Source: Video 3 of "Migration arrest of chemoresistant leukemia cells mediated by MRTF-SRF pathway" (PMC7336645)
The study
The authors inject C1498 mouse acute myeloid leukemia (AML) cells carrying EGFP into C57BL/6J mice, treat the mice with high-dose cytarabine on days 19 and 20, and film the remaining cells in the skull bone marrow of living mice by two-photon microscopy.

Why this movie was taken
It tests CCG-203971, an inhibitor of Rho-induced, SRF-mediated transcription, given five times from day 18 to day 20 around the chemotherapy. Left panel: -CCG; right panel: +CCG. From the text both appear to be cytarabine-treated; the imaging day is not stated for this movie (probably about day 21). Green, AML cells (EGFP); red, blood vessels (isolectin, Alexa Fluor 594); blue, bone tissue (second harmonic generation). The paper's images of this experiment are maximum-intensity projections. The printed clock, under each scale bar, runs from 0 to 120 min; the frame interval is not stated. Scale bars 50 µm.

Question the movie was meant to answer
Do the shape changes and movement of AML cells in the marrow after chemotherapy differ with and without CCG, and if so how?

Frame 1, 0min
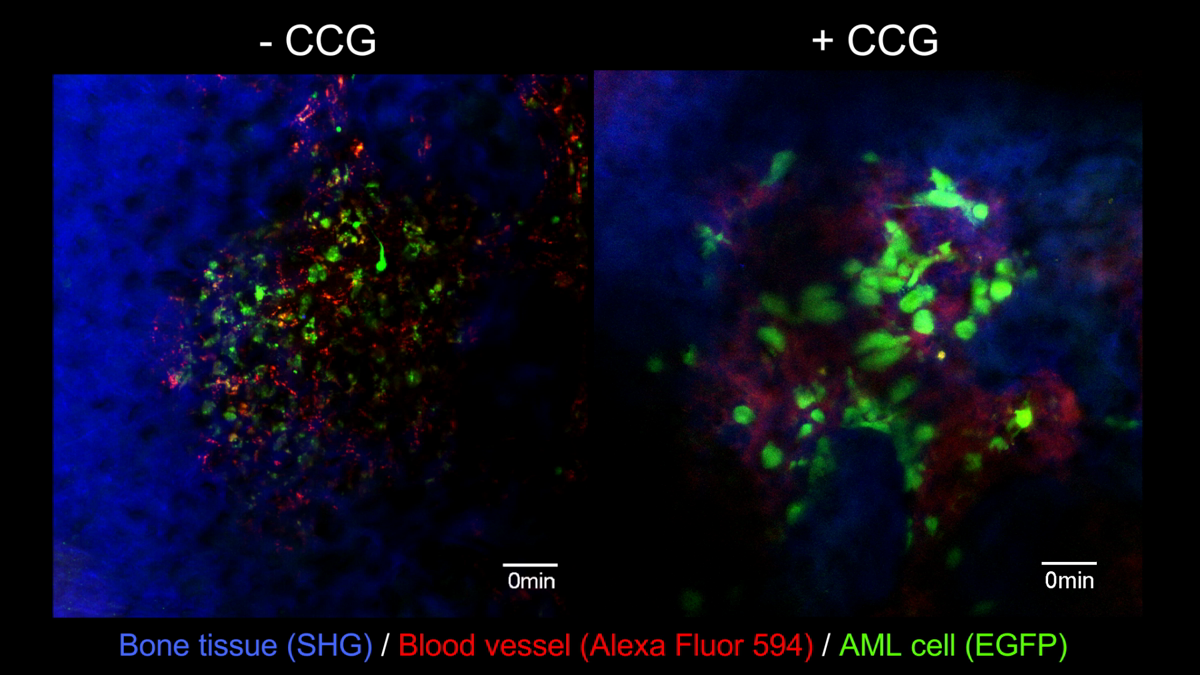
The system is a marrow pocket in the skull, where EGFP-expressing AML cells that outlasted cytarabine sit among sinusoidal vessels, enclosed by bone whose collagen gives the second harmonic signal. Cytarabine kills mainly cells that are copying DNA, so survivors may be slow-cycling or sheltered by the niche. To change shape or crawl, a cell remodels actin and contracts myosin under Rho control. In other cells, Rho-driven actin assembly also frees MRTF to enter the nucleus and activate SRF, which renews cytoskeletal genes. CCG-203971 blocks this transcriptional arm, so the movie asks whether surviving AML cells need it to deform and move.

Without CCG, the pocket holds many small EGFP-positive bodies, often about 10 µm or less, among punctate isolectin signal; some are probably fragments of dying cells or material taken up by phagocytes. One bright cell has a rounded body and a long tail, a polarized shape that suggests migration. With CCG, the AML cells are larger, often near 20 µm, and many are round or oval, yet several near vessels are elongated or branched, so the inhibitor has not abolished irregular shapes. The fields differ in cell size and vessel staining from the start, and motility cannot yet be judged.

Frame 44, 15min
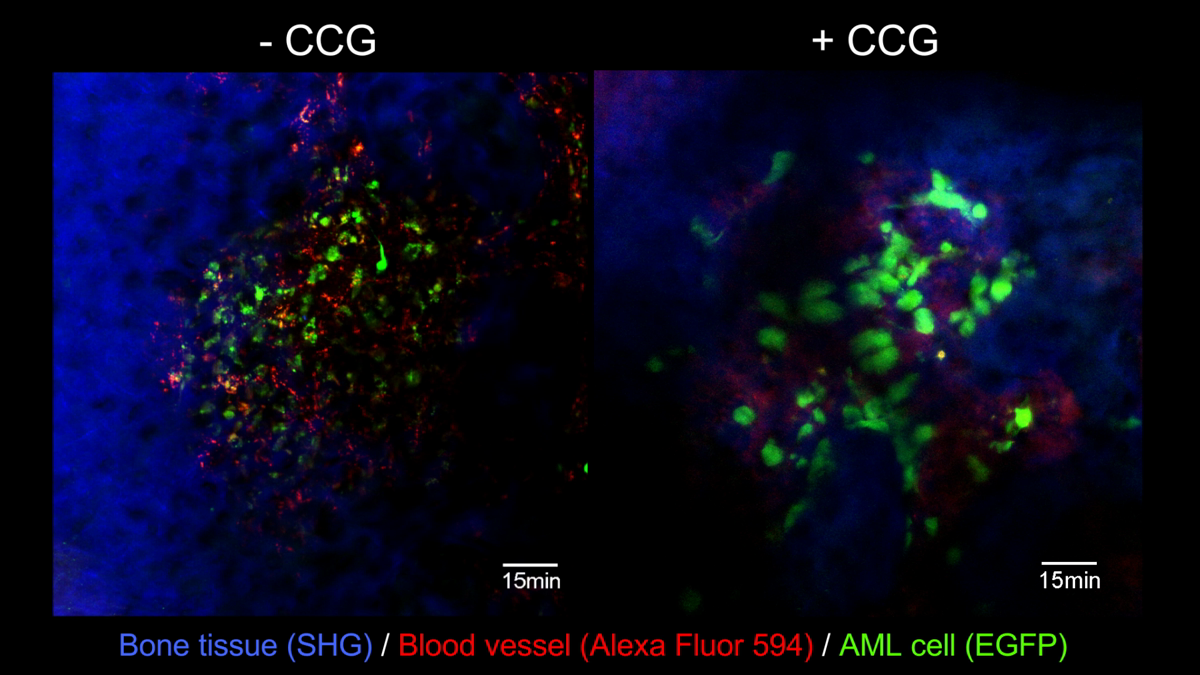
With CCG, surviving AML cells still remodel their cortex quickly while staying largely in place. Within the perivascular cluster, one oval cell pushes out a blunt process by 3 min and has lost it by 9 min. A neighbour extends a rounded lobe that persists to about 9 min, then draws back by 12 min. A spindle-shaped cell thins at its middle and ends as a shorter rod beside a compact body, which could be retraction or two overlapping cells separating. Changes within minutes probably use actin and myosin already present. Blocking SRF-driven transcription would act more slowly, by limiting resupply, so these protrusions do not show that the drug failed.

Without CCG, most EGFP-positive bodies keep their positions. The tailed cell has neither advanced nor clearly changed shape, weakening my suggestion that it was migrating; it may be anchored or stretched. A few small bright bodies, only about 6 to 7 µm across, are less settled. One in the channel that leads into the pocket is gone by 3 min, when another lies about 30 µm farther along it, and that one is gone by 6 min; carriage in a vessel would fit. Beside the tailed cell, a similar body sits still to 12 min, then at 15 min lies about 7 µm away and looks twice as large, perhaps joined by a second. Another appears at the field's edge at 15 min. These could be small AML cells or fragments.

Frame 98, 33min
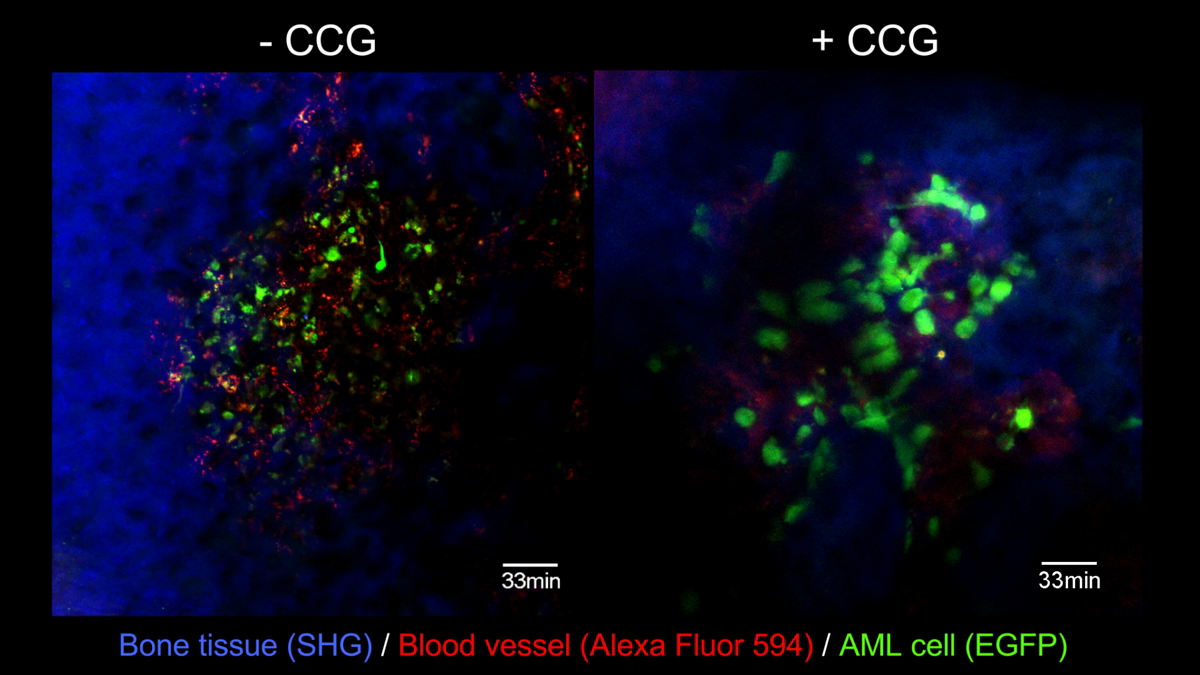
With CCG, surviving AML cells keep cycling between protrusion and retraction without net travel. Beside the vessel-rich area, one rounded cell reaches sideways as a broad lobe at 24 min and is compact again by 27 min. A neighbouring oval cell distorts around 21 min, returns to an oval, then sends out a process by 30 min; at 33 min a small bulb lies beyond it, joined by at most a thin strand. This could be a bulb-tipped protrusion, a shed fragment or another cell coming into view. Repeated extension without advance suggests that actin assembly and contraction still work, while adhesion or crowding probably prevents translocation. Most cell bodies, including the large paired ones, hold their places.

Without CCG, the tailed cell is not inert: it broadens at 21 min, and its rounded end reaches about 3 to 4 µm farther out at 24 to 27 min, then withdraws by 33 min. The small bright bodies beside it relocate. At 18 min one lies about 8 µm farther from its 15 min site, at 21 min there are two about 20 µm apart, and by 24 min only the nearer one remains. Short crawling with exchange of cells would fit, though single identities cannot be followed. A nearby group of EGFP-positive bodies loses about half its signal between 24 and 27 min, through departure or breakdown. The edge body is gone by 18 min. Remodelling therefore occurs in both fields, although larger cells make it easier to see with CCG.

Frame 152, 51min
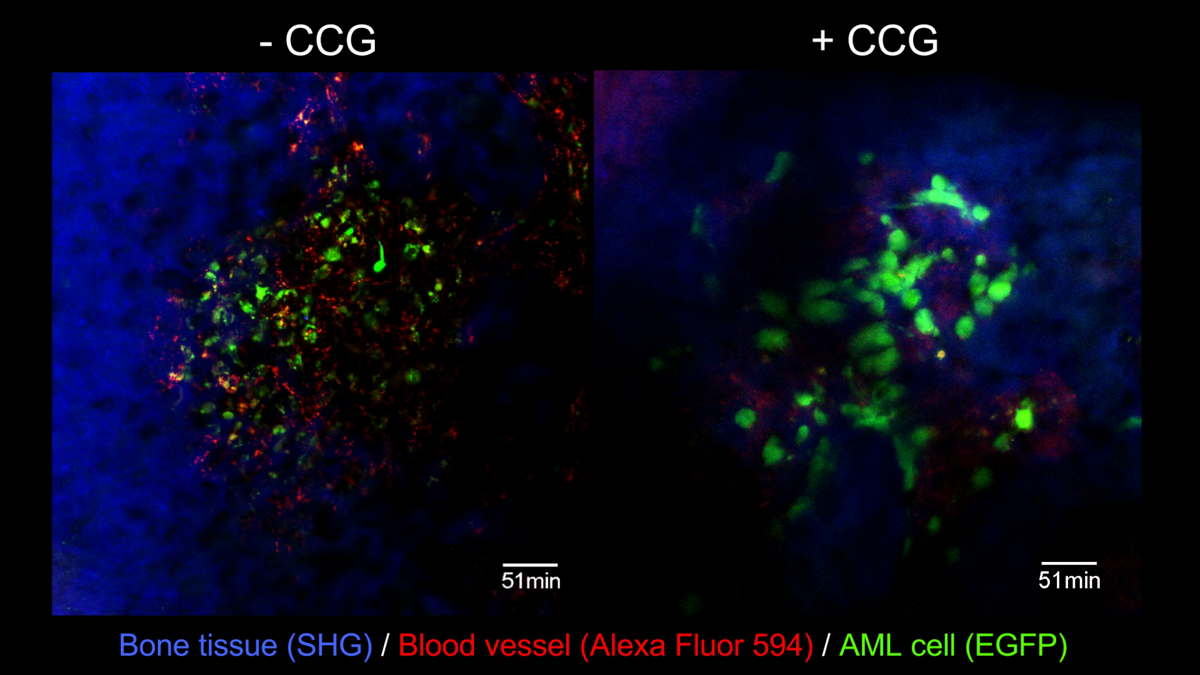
With CCG, surviving AML cells around the vessel-rich patch still extend and withdraw material within minutes, while most cell bodies hold their places. At 36 min the bulb is joined to the oval cell by a clear thin stalk, and by 39 min only a short stub remains. This favours a bulb-tipped protrusion that the cell withdrew over a passing cell or a shed fragment. Across the gap, a second rounded cell carries irregular lobes at 39 min, reaches across as a band at 42 min and is compact by 45 min, so it probably protrudes too; a small motile cell passing there could look similar.

Nearby, a process reaching from the cluster is replaced by 36 min by a rounded body that looks separate again at 48 to 51 min. This fits retraction or detachment. Such fast changes again point to existing actin and myosin.

Without CCG, the tailed cell stays anchored while its rounded end advances and withdraws by a few micrometres, clearest at 36 to 39 min. The small bright body beside it shuttles about 6 µm back and forth, moving away by 36 min and back by 42 min. A striped neighbour loses about half its EGFP between 33 and 51 min while other bodies keep theirs, which could be loss of cell contents or movement out of the imaged volume. Most remaining EGFP-positive bodies hold their places, and some may be debris.

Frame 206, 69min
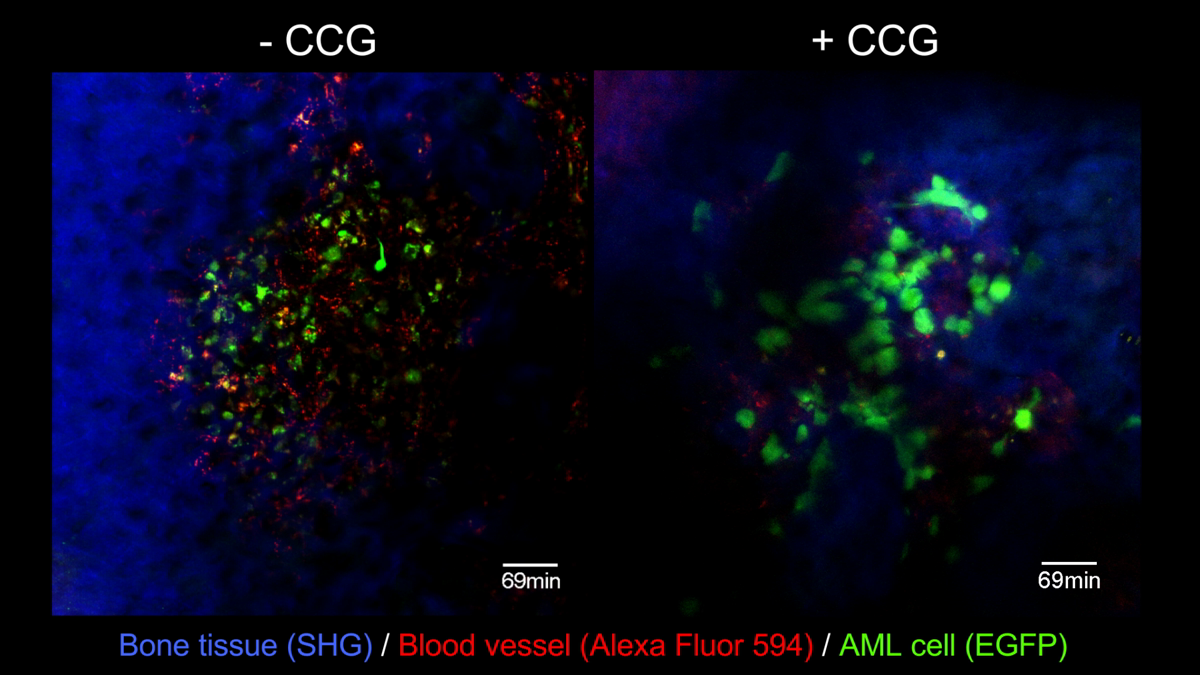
With CCG, surviving AML cells keep remodelling at fixed sites, with no clear net travel. An oval cell bordering the vessel-rich patch becomes lobed by 57 to 60 min, is compact again by 63 to 66 min and is lobed again at 69 min. This probably reflects repeated cortical pushing and contraction without the sustained front-rear polarity or traction needed to crawl. Near the second vessel area, the bright cell's short process lengthens and shortens, reaching well out at 69 min, although a neighbour lying against it could look similar. An elongated cell beside bone replaces its tapered end with a broader, side-branching foot by about 63 min, perhaps probing the matrix.

A small, compact cell near the other vessel patch turns ragged from about 63 min, with bits of signal around it. Blebbing or early fragmentation would fit, as would ruffling.

Without CCG, the tailed cell shows its strongest remodelling so far. Its body slides about 5 µm toward the rounded end by 57 min, spreads at 60 min into two broad lobes covering about 40% more area, and is compact at its old site by 63 min, while neighbours stay still. This looks like a leading end that pushes out but is pulled back by an anchored tail. The small bright body beside it jumps about 11 µm between 54 and 57 min, nearly 4 µm/min; at 60 min two such bodies are present, and by 63 min one. Fast protrusion thus occurs in both fields, which remain poorly matched.

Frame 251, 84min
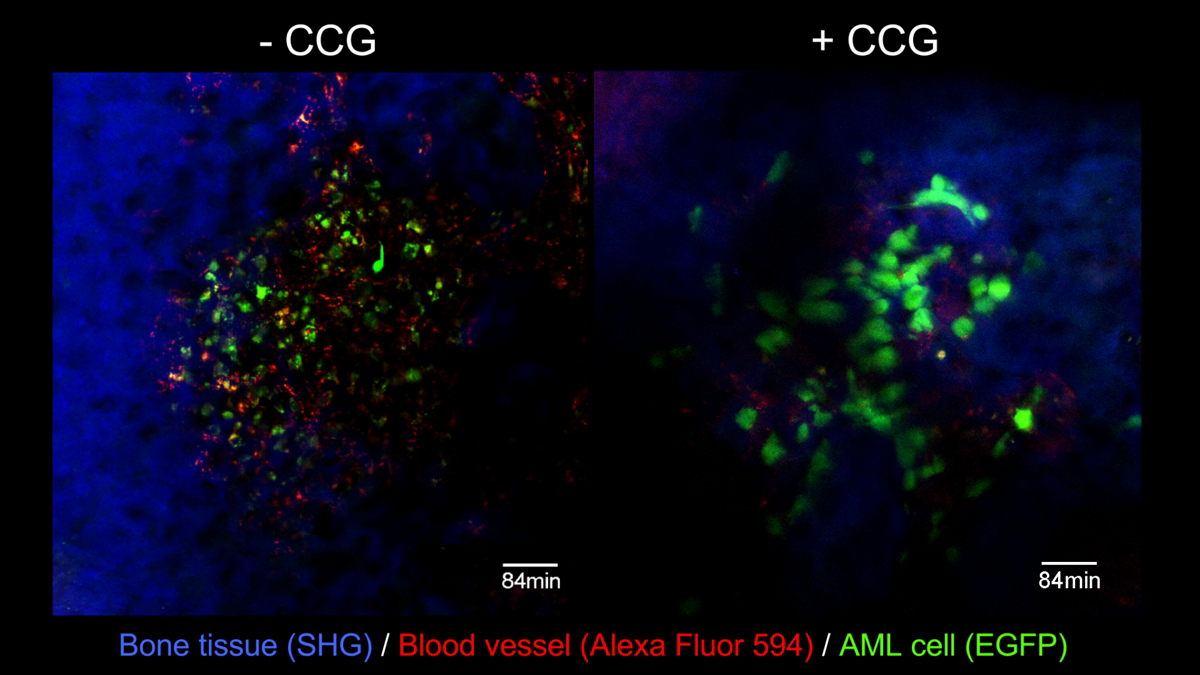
With CCG, one small AML cell may now have travelled a short distance, the first sign of this in the treated field. Two small bodies border the vessel-rich patch at 69 min. By 72 to 75 min they form an irregular shape reaching toward the oval cell across a narrow gap. At 78 min a small lobe lies against that cell and a single round body remains behind; by 81 min the lobe can no longer be told apart from the cluster. A crawl along the vessel of roughly 20 to 25 µm would fit, at about 2 to 3 µm/min, but a bridging protrusion that withdrew would look similar. If it was a crawl, my "no net travel" does not hold for every cell.

The neighbouring oval cell points briefly into the patch at 75 min, and another at the cluster's edge repeatedly grows short projections. The ragged cell persists, making rapid disintegration less likely.

Without CCG, the tailed cell holds its place with little change. A rounded neighbour about 12 µm across, bright until now, loses roughly half its remaining EGFP between 75 and 78 min and is left as a dim, granular outline with isolectin puncta, while other bodies stay bright. Leakage after membrane rupture would fit, as would departure of a cell lying over a dimmer phagocyte.

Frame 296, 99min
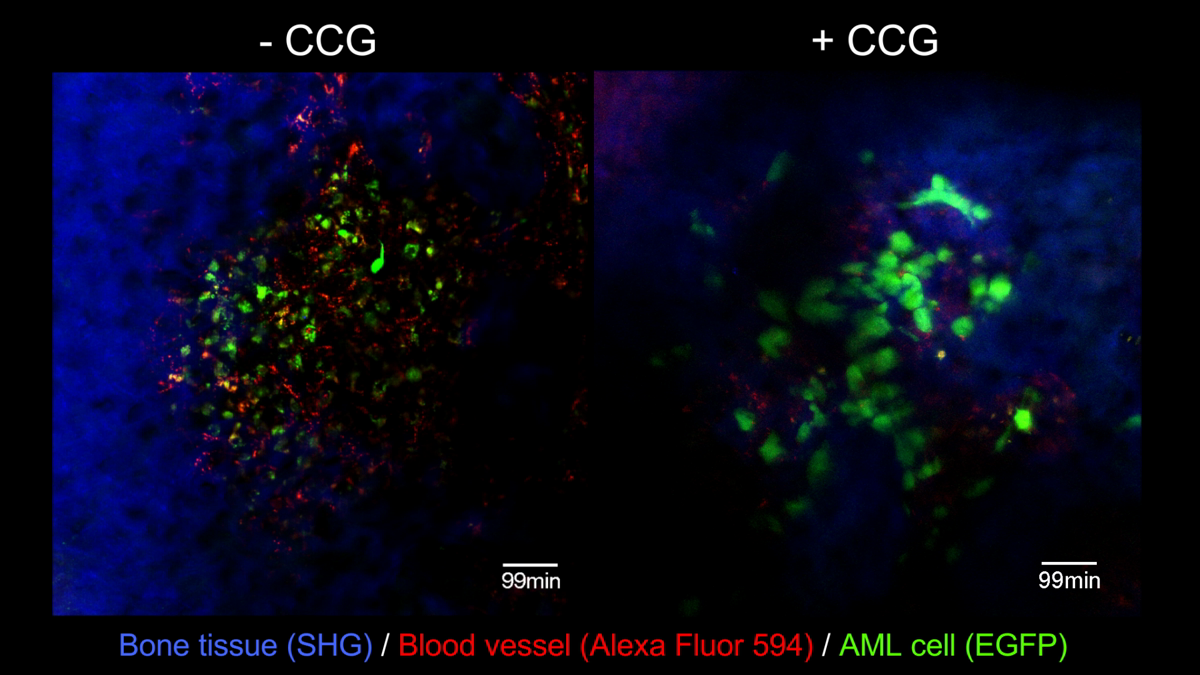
With CCG, surviving AML cells continue to push out and withdraw material where they border the vessel-rich patch, and the bridging seen around 75 min recurs. By 90 min small EGFP-positive bodies fill the gap between two oval cells. At 93 min one irregular body remains against the cluster; it is smaller at 96 min and no longer separate at 99 min, when a neighbouring cell is curved and a thin process lies beside the oval cell. Recurrence at the same site slightly favours protrusions from resident cells over one crawling cell, so the travel I suggested earlier is less secure, though repeated passage along the vessel could look similar.

An elongated cell beside bone draws back its thin tail by 90 to 93 min, then extends a thicker one by 96 to 99 min while its body stays put. That suggests renewed actin-driven protrusion around a stable anchor.

Without CCG, the tailed cell stays anchored, with its body rounding against a narrow stalk; it shortens slightly by 96 min and swells a little at 99 min. The small bright body nearby stretches out from 93 to 99 min and shifts about 5 µm along its neighbours. The dimmed cell does not regain its EGFP, so its loss was not a brief flicker.

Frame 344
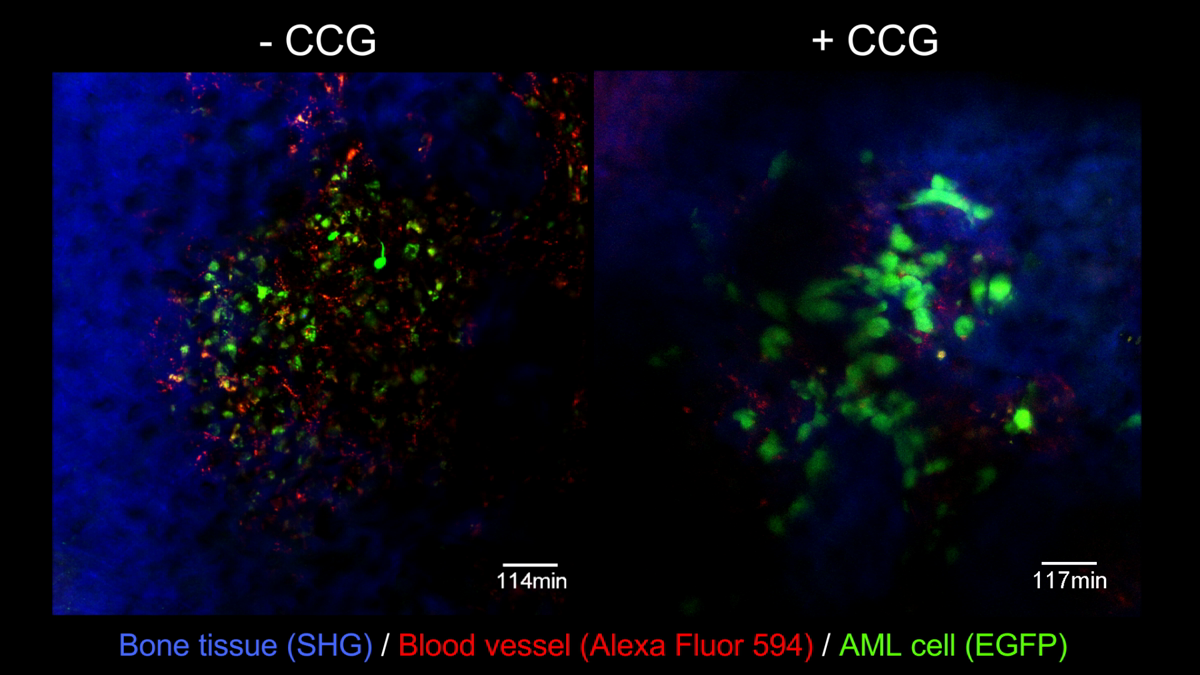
Without CCG, the tailed AML cell stretches its rounded end about 4 µm outward at 102 min, then by 105 to 114 min is a compact, rounder body on a thin, curved stalk, without travelling. Protrusion followed by cortical contraction around an anchored tail would fit, like its earlier bulge at 60 min but ending more compact. The small bright body nearby leaves its neighbours and by 114 min lies about 9 µm from its 99 min site, a slow net crawl. Another body, about 7 to 8 µm across, appears near the channel's mouth at 108 min only, so it was passing through or moved out of the imaged volume.

With CCG, the bright cell by the second vessel area draws in the process on one side, from about 36 µm from the cell's centre at 105 min to 21 µm at 114 min, while a broad, faint extension on the other side remains reaching out at 117 min. This suggests shifting polarity, although either part may be a neighbour. A dim cell further from the vessels broadens and curls, shifting about 10 µm. Next to bone, a small lobe appears beside another dim cell at 114 min and is larger at 117 min, a new protrusion or a second cell emerging. A small rounded body in the vessel-rich gap at 108 min is brief, as before. CCG-treated cells therefore still deform, with little net travel.

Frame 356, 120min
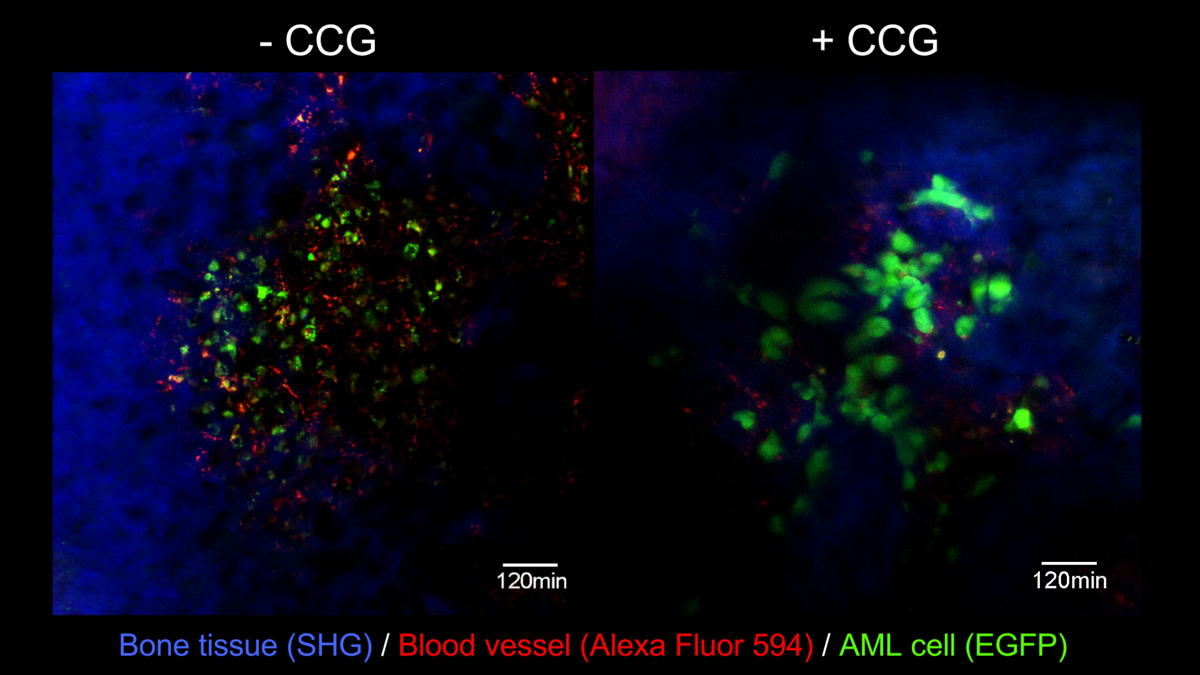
Without CCG, two EGFP-positive bodies now leave their sites. The anchored tailed cell, which had just rounded onto a thin stalk, vanishes body and tail between 114 and 117 min and has not returned by 120 min. Its neighbours stay sharp, so a focus shift is unlikely. The earlier rounding may have preceded detachment, followed by exit from the imaged volume or into a vessel. Lysis, with loss of EGFP, would also fit. The small bright body that had been shuttling nearby disappears in the same interval, and a similar compact body appears about 28 µm away, remaining at 120 min. If it is the same one, it moved at 9 µm/min or more, fast amoeboid crawling or passive carriage.

With CCG, the bright cell by the second vessel area loses its upper process by 120 min, leaving a small separate body, while most cells hold position. One treated cell may relocate: beside bone, the lobe that emerged at 114 min ends about 16 µm farther on at 120 min, nearly 3 µm/min, spreading against a large neighbour while a dimmer body stays behind. A long protrusion would look similar. The fastest possible jump is thus untreated, but both fields hold mostly settled cells with a few movers, and the small numbers and poorly matched fields do not prove inhibition.

